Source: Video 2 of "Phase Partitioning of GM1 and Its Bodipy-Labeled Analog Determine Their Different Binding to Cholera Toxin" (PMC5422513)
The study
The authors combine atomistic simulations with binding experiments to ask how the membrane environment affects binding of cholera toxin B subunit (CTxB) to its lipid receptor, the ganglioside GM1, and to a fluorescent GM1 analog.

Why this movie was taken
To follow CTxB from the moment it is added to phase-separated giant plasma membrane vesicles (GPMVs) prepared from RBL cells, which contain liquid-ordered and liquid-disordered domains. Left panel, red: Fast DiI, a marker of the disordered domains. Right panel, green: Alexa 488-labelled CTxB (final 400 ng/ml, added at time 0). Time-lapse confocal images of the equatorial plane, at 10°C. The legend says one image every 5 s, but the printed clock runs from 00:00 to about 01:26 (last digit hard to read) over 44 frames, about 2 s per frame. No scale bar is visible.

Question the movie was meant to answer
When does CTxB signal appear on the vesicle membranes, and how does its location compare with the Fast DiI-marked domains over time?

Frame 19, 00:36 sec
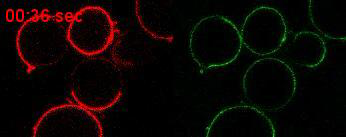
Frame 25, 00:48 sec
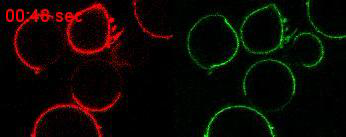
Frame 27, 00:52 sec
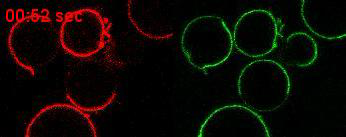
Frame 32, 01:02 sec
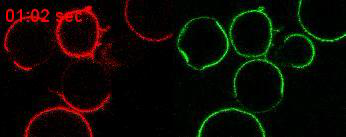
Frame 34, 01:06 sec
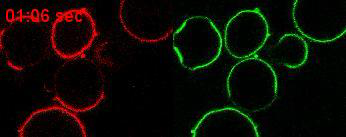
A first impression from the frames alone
Toxin-loaded Lo stretches become flat or slightly indented, with kinked edges, while the Ld segments between them bulge. Seen: this vesicle is nearly round at first. From about 28-30 s its upper-right Lo edge becomes kinked, by 48-58 s that edge appears to step inward from the Ld contour, and at 56-68 s the lower-left Lo stretch is straight or slightly concave beside a bulging Ld segment. Known: CTxB can favour inward curvature by bending membrane around its five same-face binding sites, and Lo membrane is stiffer. Inference: toxin crowding may flatten or invert Lo domains once enough is bound, because the faceting follows loading rather than being present at time 0. Deflation plus line tension could produce the same shape without toxin.

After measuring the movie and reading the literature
Toxin-coated membrane flattens only near domain edges
As cholera toxin B coats one cell-derived vesicle, the ordered membrane next to its domain edges becomes flat or slightly dented while the disordered membrane bulges, yet equally toxin-coated membrane away from the edges stays round; no toxin-free vesicle was filmed, so the cause is untested.

No toxin-free vesicle was filmed, so this movie cannot say what causes the shape change. What can be seen is clear in one vesicle and weak in a second.

In the upper-left vesicle, ordered (Lo) and disordered (Ld) membrane start almost equally curved, 0.94 and 1.05 of a circle. By frames 31-34 they are 0.60 and 1.50. All four sites visible on this vesicle flatten: both edges of the large toxin-rich cap and two small patches. The flat part lies on the toxin-rich side, beside an outward kink. It begins by about 20-24 s, earlier than first noted. True inward curvature is sub-pixel and convincing only in the lower-left patch.

The deciding measurement was curvature against distance from the domain edge. In frames 31-34, membrane next to the edges and membrane in the middle of the cap carry the same toxin signal, 148, but have curvature 0.31 and 1.09. With toxin held constant, curvature depends on distance in six of six time blocks. With distance held constant, toxin matters little in five of six; in frames 23-26 it correlates strongly, -0.81, which goes against my reading. So do the mild toxin enrichment near edges before frame 31 and the lower-left patch, which is both the brightest and the most dented.

Among other vesicles, a neighbouring GPMV shows a weak version at its one well-measured edge. Two GPMVs without visible boundaries end nearly circular, although one was angular for a time, so forces unrelated to a visible boundary also act. Two GPMVs could not be measured. Both phase-separated GUVs in Movie 1 stayed round.

The best account is ordinary edge mechanics in a slack vesicle: line tension draws in the boundary, stiff Lo flattens and soft Ld kinks outward. Area falls about 4% at nearly constant perimeter, which fits slackening but could also be a focus change. Tension and stiffness were not measured. A toxin effect confined to edges remains possible, since cholera toxin B is known to bend membrane inward, chiefly at the nanoscale. Pulling is also possible: a filament hangs from the lower edge just as its kink appears.

The source paper uses the movie only to show where toxin binds. Figure 3B shows the pointed edge without comment, and neither the text I read nor the supplement's figure captions covers shape. Toxin bending and domain-edge shaping are both known; this large-scale combination, strong in one GPMV, is what is left as new.

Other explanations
(a) CTxB negative curvature or outer-leaflet compression, acting alone or through the boundary: about 25%. For: follows loading in time; trough on the toxin side in 7 of 7 time blocks; densest patch most concave; f23-26 correlation; CTxB negative curvature is established, mostly at the nanoscale. Against: at equal green the middle of the cap is round; the loaded no-boundary GPMV is round at the end; GUV Lo caps are round, though GUVs may be tauter and their loading cannot be compared. (b) Flow, pulling by filaments, or contact with neighbours: about 15%. For: DiI filament at the lower edge in f6, f7, f9, just when its kink first appears; vesicles drift; the no-boundary top-centre GPMV becomes angular and then round again, so forces unrelated to a visible boundary do act; the upper edge faces a neighbour. Against: the lower-left patch has no visible neighbour and edges deepen over tens of seconds. (c) Rotation or focus change bringing pre-shaped domains into the plane: probably contributes to the patches that appear within 2-3 frames; does not explain gradual deepening at edges whose angles move little. (d) Tracing, compression or polarisation artefact: under 5% for the flattening (plain by eye; same tracer gives K about 1 on GUVs and mid-cap), but the sub-pixel depth values are uncertain.

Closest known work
Nearest opened: PMC8402489 (review). It reports CTxB-induced negative curvature requiring at least two GM1 per CTxB, and says phase separation and line tension can add to bending; it considers toxin crowding unlikely as the driver. Same: toxin, sense of bending, role for phase boundaries. Differs: mostly nanoscale buds. PMC5458942 (opened): osmotically stressed GUVs with GM1; CTxB speeds shape changes without changing their range. Differs: 10% GM1, imposed stress, phase contrast, no edge curvature. Abstract or opening only: PMC5666388 (simulated CTxB curvature, about 36 nm radius), PMC10784401 (theory of necks between two membrane domains), PMC11043355 (flat crystals in curved fluid vesicles). Left as new: a micrometre-scale flattening on the toxin-rich side of Lo/Ld edges in a GPMV while CTxB loads, strong in one vesicle.

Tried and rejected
Red-channel baseline before toxin: usable only at the lower edge, because of clock text and a neighbour. First trace of the central GPMV ran onto the large vesicle (rows discarded); repeated with masking, still unreliable near 90-145 degrees. First circularity values were biased by pixel noise; a check is used. Small right and upper-right GPMVs: arc fits jumped to neighbours or failed, not counted. Curvature simply proportional to toxin density: rejected inside the large cap in 5 of 6 blocks, not in f23-26. Separating time, loading and slackening: not possible, since all change together. Literature searches for CTxB-loaded concave domains in GPMVs found no direct match; older biophysics papers may lie outside the open collection.

